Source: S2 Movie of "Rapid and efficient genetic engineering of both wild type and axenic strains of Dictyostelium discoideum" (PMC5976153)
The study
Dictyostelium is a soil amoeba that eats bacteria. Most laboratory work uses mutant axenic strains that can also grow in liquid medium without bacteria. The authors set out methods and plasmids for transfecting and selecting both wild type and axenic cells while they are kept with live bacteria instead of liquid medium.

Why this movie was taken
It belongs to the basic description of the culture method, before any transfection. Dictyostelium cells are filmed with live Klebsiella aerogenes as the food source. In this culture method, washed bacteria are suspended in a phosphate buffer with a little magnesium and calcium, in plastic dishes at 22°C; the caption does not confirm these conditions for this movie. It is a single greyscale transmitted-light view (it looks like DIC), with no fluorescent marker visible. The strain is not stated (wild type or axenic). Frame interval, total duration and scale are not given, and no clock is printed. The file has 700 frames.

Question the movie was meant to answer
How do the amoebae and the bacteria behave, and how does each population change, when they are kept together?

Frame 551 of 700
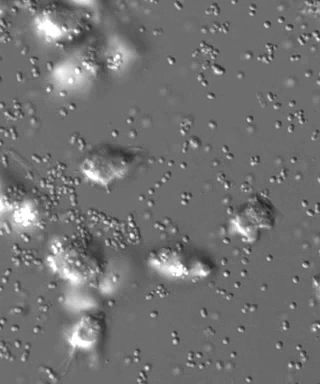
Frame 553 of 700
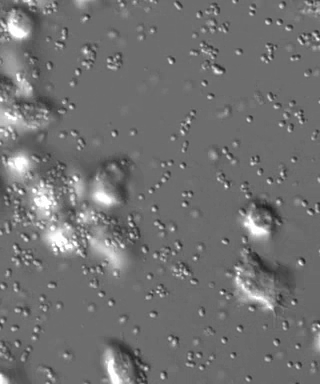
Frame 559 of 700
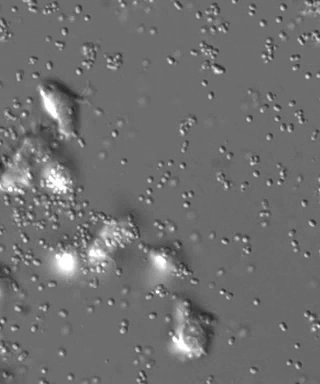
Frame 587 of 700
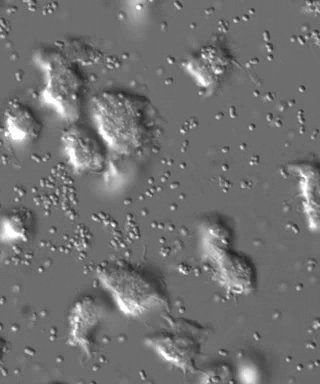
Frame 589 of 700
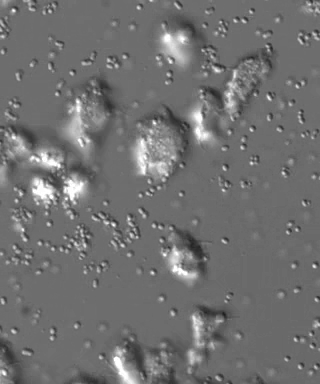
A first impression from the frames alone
Packed bacterial clusters survive repeated amoeba visits while loose bacteria disappear. Seen: scattered bacteria thin out across the field, while clusters left of centre persist under or beside many amoebae, including cells in close focus (603-605). Some packed rods go only late, after floor-level cells settle on them (667-675, 685-693). Established: uptake needs close contact and depends on prey shape and surface. Inference: capsule, matrix or floor adhesion may make a physical refuge from grazing. Cells lying too high to touch the prey could also explain it.

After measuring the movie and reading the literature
Long-settled bacteria outlast grazing; clumping adds some shelter
In one movie of amoebae clearing bacteria, 44 of 50 tracked survivors had already been sitting at the same spot on the dish floor about 40 frames before the cohort began, whether alone or in clusters, although packed bacteria still did somewhat better than lone ones.

The test that would settle cause, varying adhesion and packing separately, cannot be run here; this is one movie, and the other two opened cannot resolve a bacterial bed.

Dictyostelium thins a bed of Klebsiella until few bacteria remain. The first reader saw packed clusters left of centre persist and suggested a physical refuge. The visible part is broadly right. From 541 to 681 the cluster region fell from 98 to 57 detected bacteria, the rest of the field from 183 to 58. Clusters erode slowly but are not spared: a clump under an in-focus amoeba at 685-693 is largely gone afterwards.

Per visit, isolated bacteria were lost 67% of the time (n=207), the most packed 15% (n=46). But bacteria with no amoeba over them showed the same gradient, 30% to 2.5% over a few frames: many lone ones are simply loose. I then asked how long each had already sat at its spot. Recent arrivals were lost in 78% of visits when sparse and 45% when packed; at the longest age tracked, 13% and 12%. In a cohort followed from 551 to 681, 44 of 116 earlier residents survived against 6 of 156 newcomers; packed newcomers were 0 of 28, lone residents 15 of 47. Some lone rods can be followed by eye from 541 to 695.

So prior residence separates fates more than packing does (21 of 63 packed against 17 of 121 sparse survive). I infer firm lodgement on the floor, but adhesion was not measured, and any lasting difference between bacteria or places would sort survivors likewise.

Evidence for a packing shield remains. Density keeps an effect after age adjustment and among residents alone; at ages 16-35 loss is 28% sparse against 10% packed. Cluster interiors lose less than edges (1 of 29 against 36%). Packed residents survive 21 of 35. Most of those lie in one region: outside it packed residents do no better (25% of 8 against 31% of 39), and sliding neighbours can mimic interior survival.

Cover is also not contact. Floor bacteria stay sharp beneath blurred amoebae at 651-663, and sharper cover goes with more loss. Limited intake per amoeba may contribute.

The source paper's text, Fig 1 and S2 Protocol report none of this. Nearest known: macrophages must lift attached E. coli off a surface; aggregates resist neutrophils and Dictyostelium. This is a new case of known kinds.

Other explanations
1. Packed cluster as a physical refuge. For: raw loss about 4-fold lower; the age-adjusted packing term; interior sites lost 1/29 per visit, mid 24% of 85, edge 36% of 55; among residents 0/24, 11% of 66, 20% of 71. Against: packed newcomers 0/28 survive; isolated residents 15/47 survive; outside the box packed residents do no better (25% of 8 v 31% of 39). Caution both ways: a neighbour sliding into a vacated interior site mimics survival (chance rematch about 11%), and shifting within a clump makes a resident look new or lost. 35-40% as an added effect.
2. Limited intake per amoeba (dilution). For: hazard times local number rises from 0.33 to 0.7-0.8 and levels off. Against: confounded with age; local number undercounted in clumps. About 20% as a contributor.
3. Amoebae too high to touch. For: frames 651-663; sharper cover goes with more loss, 0.54 [0.04,0.99]. Against as sole cause: see-through rate 71-81% across packing classes, but measurable only in survivors; packing gradient remains in the sharpest third (0.67-0.76 sparse v 0.28-0.44 packed). May explain part of the box effect, -0.43 [-0.82,-0.01] (not age-adjusted). True contact was not measured. About 30% as a contributor.
4. Capsule, matrix, dead bacteria: DIC cannot tell. The paper calls these bacteria mono-disperse and non-biofilm-forming. Untested.
5. Tracking error: rematches corrected; two presence scores agree. Under 10% as the whole explanation.

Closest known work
Nearest opened: PMC3791455 (passages): macrophages must break bacterium-surface bonds by lamellipodial lift-off before engulfing E. coli. Same: floor attachment as an obstacle to uptake. Differs: macrophages, no residence history or packing. Left as new: in a Dictyostelium-Klebsiella movie, prior residence sorts survivors among both lone and packed bacteria.
PMC3716708 (passages): staphylococci adhering to glass; number taken rises linearly with number adhering, which does not favour a density refuge. Differs: mammalian phagocytes.
PMC7568703 (passages): larger aggregates less often phagocytosed by neutrophils. Same: packing protects. Differs: pre-formed aggregates.
PMC12501158 (passages): B. subtilis filaments and aggregates escape Dictyostelium by outsizing it. Same predator; differs: true aggregates of mutants or induced states.
PMC3574025 (passages): capsule noted as important in preventing K. pneumoniae uptake by Dictyostelium. No spatial analysis seen.
PMC7416115 (passages): shape-dependent uptake, K. aerogenes in suspension. PMC7763514 (passages): amoebae detach marine biofilms.

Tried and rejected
Fewer amoebae over the clusters as the whole explanation: cover there is about equal or higher for 541-661. Focus height as the whole explanation: packing gradient remains under the sharpest cover. Constant intake per amoeba: looked good on raw hazards, weakened by uncovered losses and age. Coarse 20-frame matching gave chance rematches; redone with tighter tolerance and correction. My stronger claim that packing hardly matters was dropped because packing survives age adjustment.

